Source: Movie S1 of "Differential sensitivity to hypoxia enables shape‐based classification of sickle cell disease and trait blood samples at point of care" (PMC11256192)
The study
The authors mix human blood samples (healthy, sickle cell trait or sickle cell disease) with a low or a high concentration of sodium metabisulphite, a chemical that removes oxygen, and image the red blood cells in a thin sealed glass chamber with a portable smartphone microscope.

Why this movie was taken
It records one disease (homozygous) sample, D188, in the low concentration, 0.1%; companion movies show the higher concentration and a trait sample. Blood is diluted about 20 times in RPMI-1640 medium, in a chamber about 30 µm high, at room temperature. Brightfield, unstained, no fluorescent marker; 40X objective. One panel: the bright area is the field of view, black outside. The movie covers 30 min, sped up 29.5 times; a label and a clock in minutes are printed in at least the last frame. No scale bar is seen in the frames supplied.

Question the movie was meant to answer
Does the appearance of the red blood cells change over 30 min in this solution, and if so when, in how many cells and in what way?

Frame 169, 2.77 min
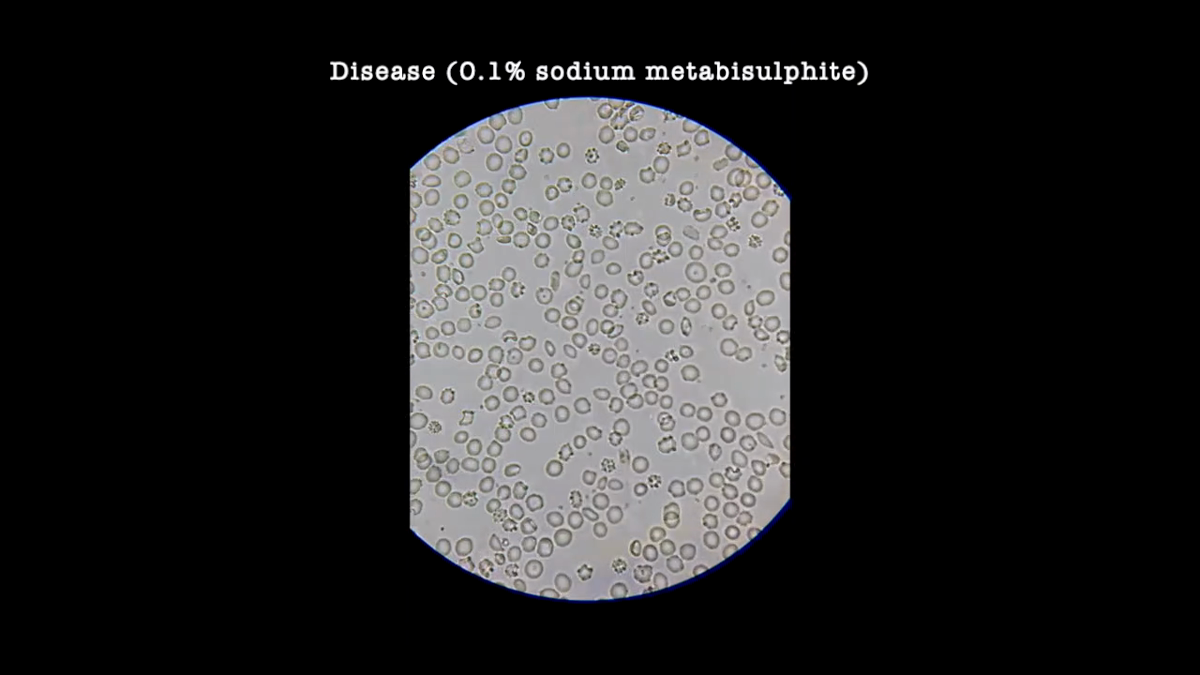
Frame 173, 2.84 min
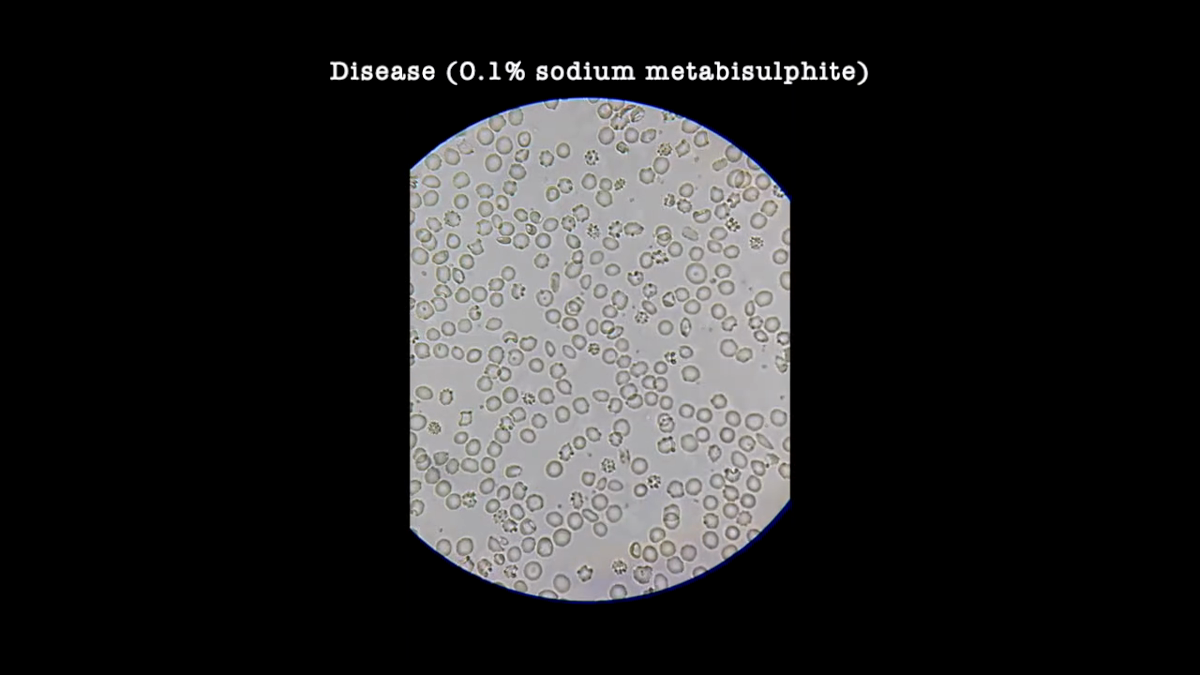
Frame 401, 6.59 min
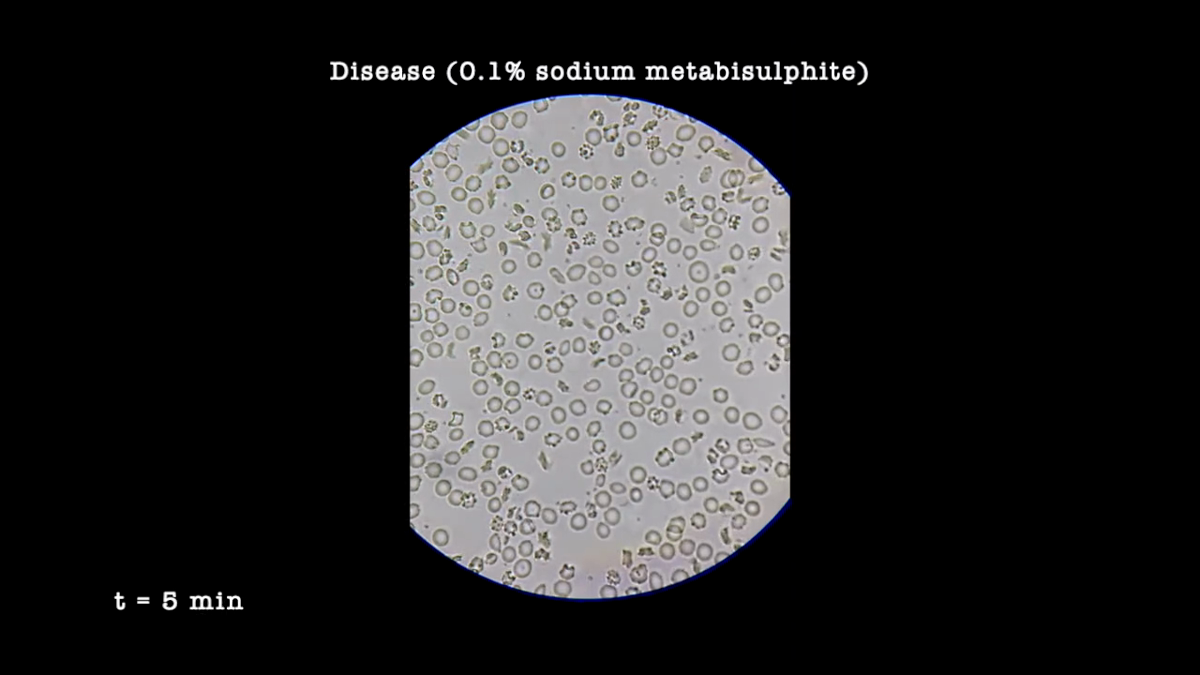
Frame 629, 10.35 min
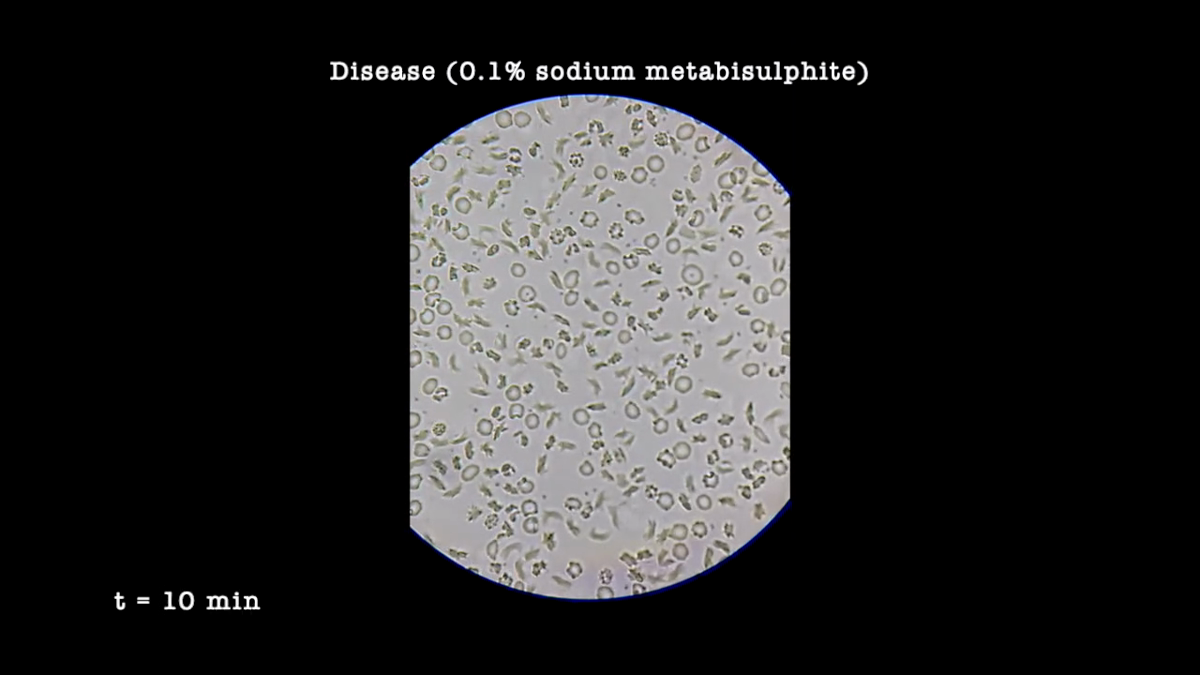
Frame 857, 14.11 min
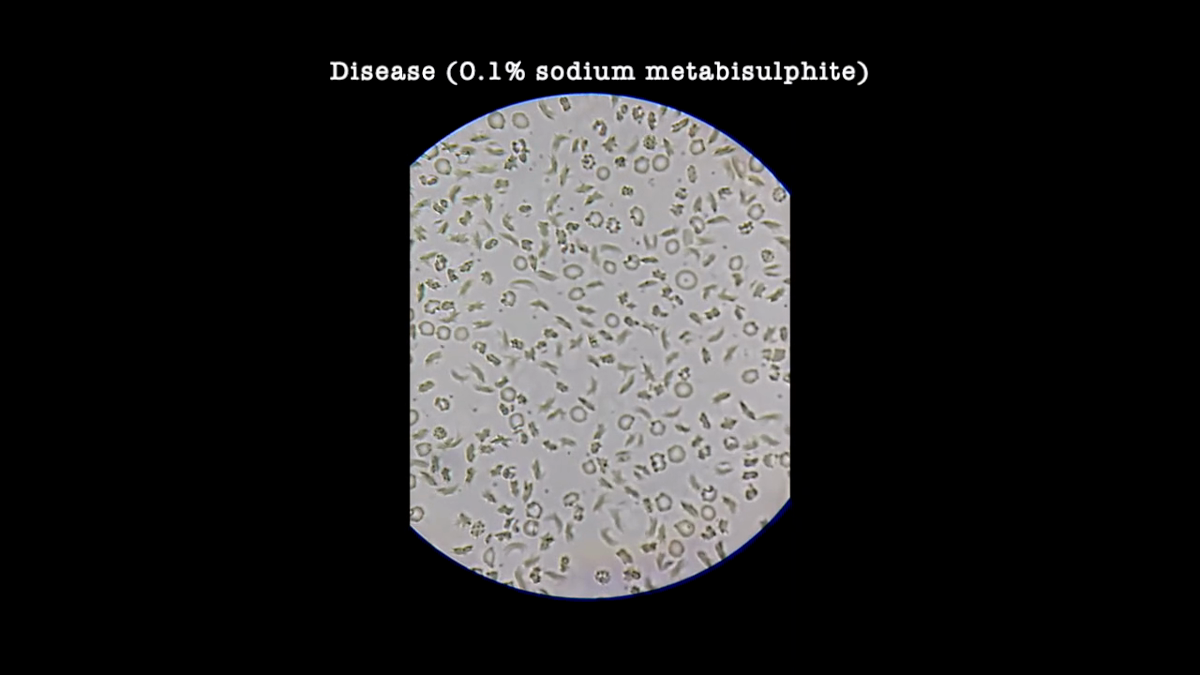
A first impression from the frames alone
The final shape seems to depend on when a cell converts: compact and jagged early, long and curved later. Seen: many early converts are small, dark and ragged, whereas many cells that collapse during and after the main wave become long, tapered crescents, including very thin arcs near 12.5 to 13 min. Established: from other work, rapid oxygen loss favours granular forms and gradual loss favours elongated ones. Inference: here both kinds arise in one shared chamber, so each cell's own nucleation rate (dense cells with many fibre domains, slower cells with few aligned ones) may matter as well as the oxygen ramp. Starting cell size is a confounder.

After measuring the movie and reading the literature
First cells to sickle end up compact
In one slowly deoxygenated blood sample from a patient with sickle cell disease, none of the 13 tracked red cells that collapsed in the first 5 minutes became long, against 56 of 115 that collapsed later, and among the later ones timing made no difference to shape.

Red cells carrying sickle haemoglobin collapse when oxygen falls and the protein forms fibres. The first reader proposed that early-collapsing cells become compact and jagged, later ones long and curved. I tracked the cells to test it.

What goes against it comes first. The link rests on 13 cells: among the 115 that collapsed after 5 min, timing and final aspect ratio are unrelated (rho 0.003). Cells collapsing after 10 min are not longer, and curvature does not differ. A linear time effect is weak (rho 0.18) and disappears with covariates (p=0.13). It did not repeat in the same donor at the higher concentration (31 cells, none elongated) or significantly in trait blood (60 cells). Many early jagged cells were spiky at 0.07 min and are not converts; of 38 already small or textured cells followed, one elongated.

What stands is narrower. Of 128 cleanly tracked converts in this movie, 0 of 13 collapsing before 5 min ended elongated (aspect ratio above 2.5), against 56 of 115 later (p=0.0005). A permutation test over all cut times gives p=0.0016. Starting area is equal, and in pairs matched for size, darkness, texture and initial shape the early cell was less elongated in 11 of 13 (p=0.008). So the reader's own refutation, no link after size correction, is not met. With the cut at 6 min the difference is visible within seconds of collapse, so unequal ageing is unlikely. Blind scoring called 12 of the 13 compact.

The cause is untested. I favour, at about 50%, fast-polymerising cells that collapse first and form many fibre domains. Initially darker cells end more compact, but darkness barely predicts timing. Pre-existing crenation or dehydration is a serious rival: early converts were more textured, and only three smooth early cells exist. A global slowing of oxygen loss predicts a later drift that is absent. Deciding would need single-cell haemoglobin mass, polarised light and several donors.

The source paper reports shape mixtures, roundness and first-sickling delay per solution (Figures 2, 3, 4, 7); nothing I read relates a cell's own timing to its shape. The general relation is known: PMC5367819 uses mean delays of 8.7, 19.8 and 23.6 s for granular, elongated and classic sickle cells. This is a slow-ramp case of that relation; the apparent step is the only fresh feature, from one donor and one field.

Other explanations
1) Pre-existing crenation or dehydration makes cells both collapse early and end compact; about 30%, overlapping the first account. For: early (<6 min) converters are more textured at the start (0.152 vs 0.132, p<0.0001); only 3 of 23 lie in the smooth half (AR 1.76, 2.26, 2.58; contrast p=0.33), so smooth cells cannot test it. The reagent mix is acidic (pH 6.05), a possible source of shape stress (inference). Against: the step survives texture as a covariate and in matched pairs (11 of 13), and holds in the textured half (1.79 vs 2.30, p=0.016).
2) Global oxygen ramp: loss is faster early (tau 12.2 min); about 12%. Against: predicts continuing drift after 5-6 min, not seen. Oxygen in this chamber was not measured.
3) Artefact or chance with 13 cells (outline threshold, swaps, post-hoc cut); about 8%. Against: permutation over cuts, looser and stricter filters, before-exposure values by bin, matched lag, blind scoring. For: visible track/timing errors in the a check montage; no repeat.
4) Starting size: rejected (rho with time 0.02, with final AR 0.00).

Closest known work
Nearest, opened: PMC5367819. Its model uses mean delay times of 8.7 s granular, 19.8 s elongated, 23.6 s classic sickle, from earlier microfluidic and in vivo work it cites, and states that gradual oxygen loss gives elongated/crescent and rapid gives granular cells. Same: the quickest cells are granular. Differs: oxygen lost within 15 s, delays in seconds, class means. Left as new here: the same association on a minutes-long ramp in tracked cells of equal starting area, apparently as a step.
Source PMC11256192, opened: rate versus shape between solutions, not between cells.
PMC11008125, keyword-opened: single-cell sickling kinetics; no match for granular, elongated, crescent or aspect ratio.
PMC3033152, not opened (abstract opening): dense dehydrated cells polymerise readily.
From memory, not found by title search: Christoph, Hofrichter, Eaton 2005 on sickled-cell shape; would probably lower novelty further.

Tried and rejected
First segmentation missed spiky cells because the field mask had holes, fixed in a check. A batch timed out and a background job was killed; solved by cropping. 'Later = longer' rejected beyond the first 5 min. 'Later = more curved' not supported. Starting size rejected. Field position not supported; upper and lower halves agree (1.76 vs 2.51; 1.85 vs 2.51). Smooth-cells-only test: underpowered (3 early cells).

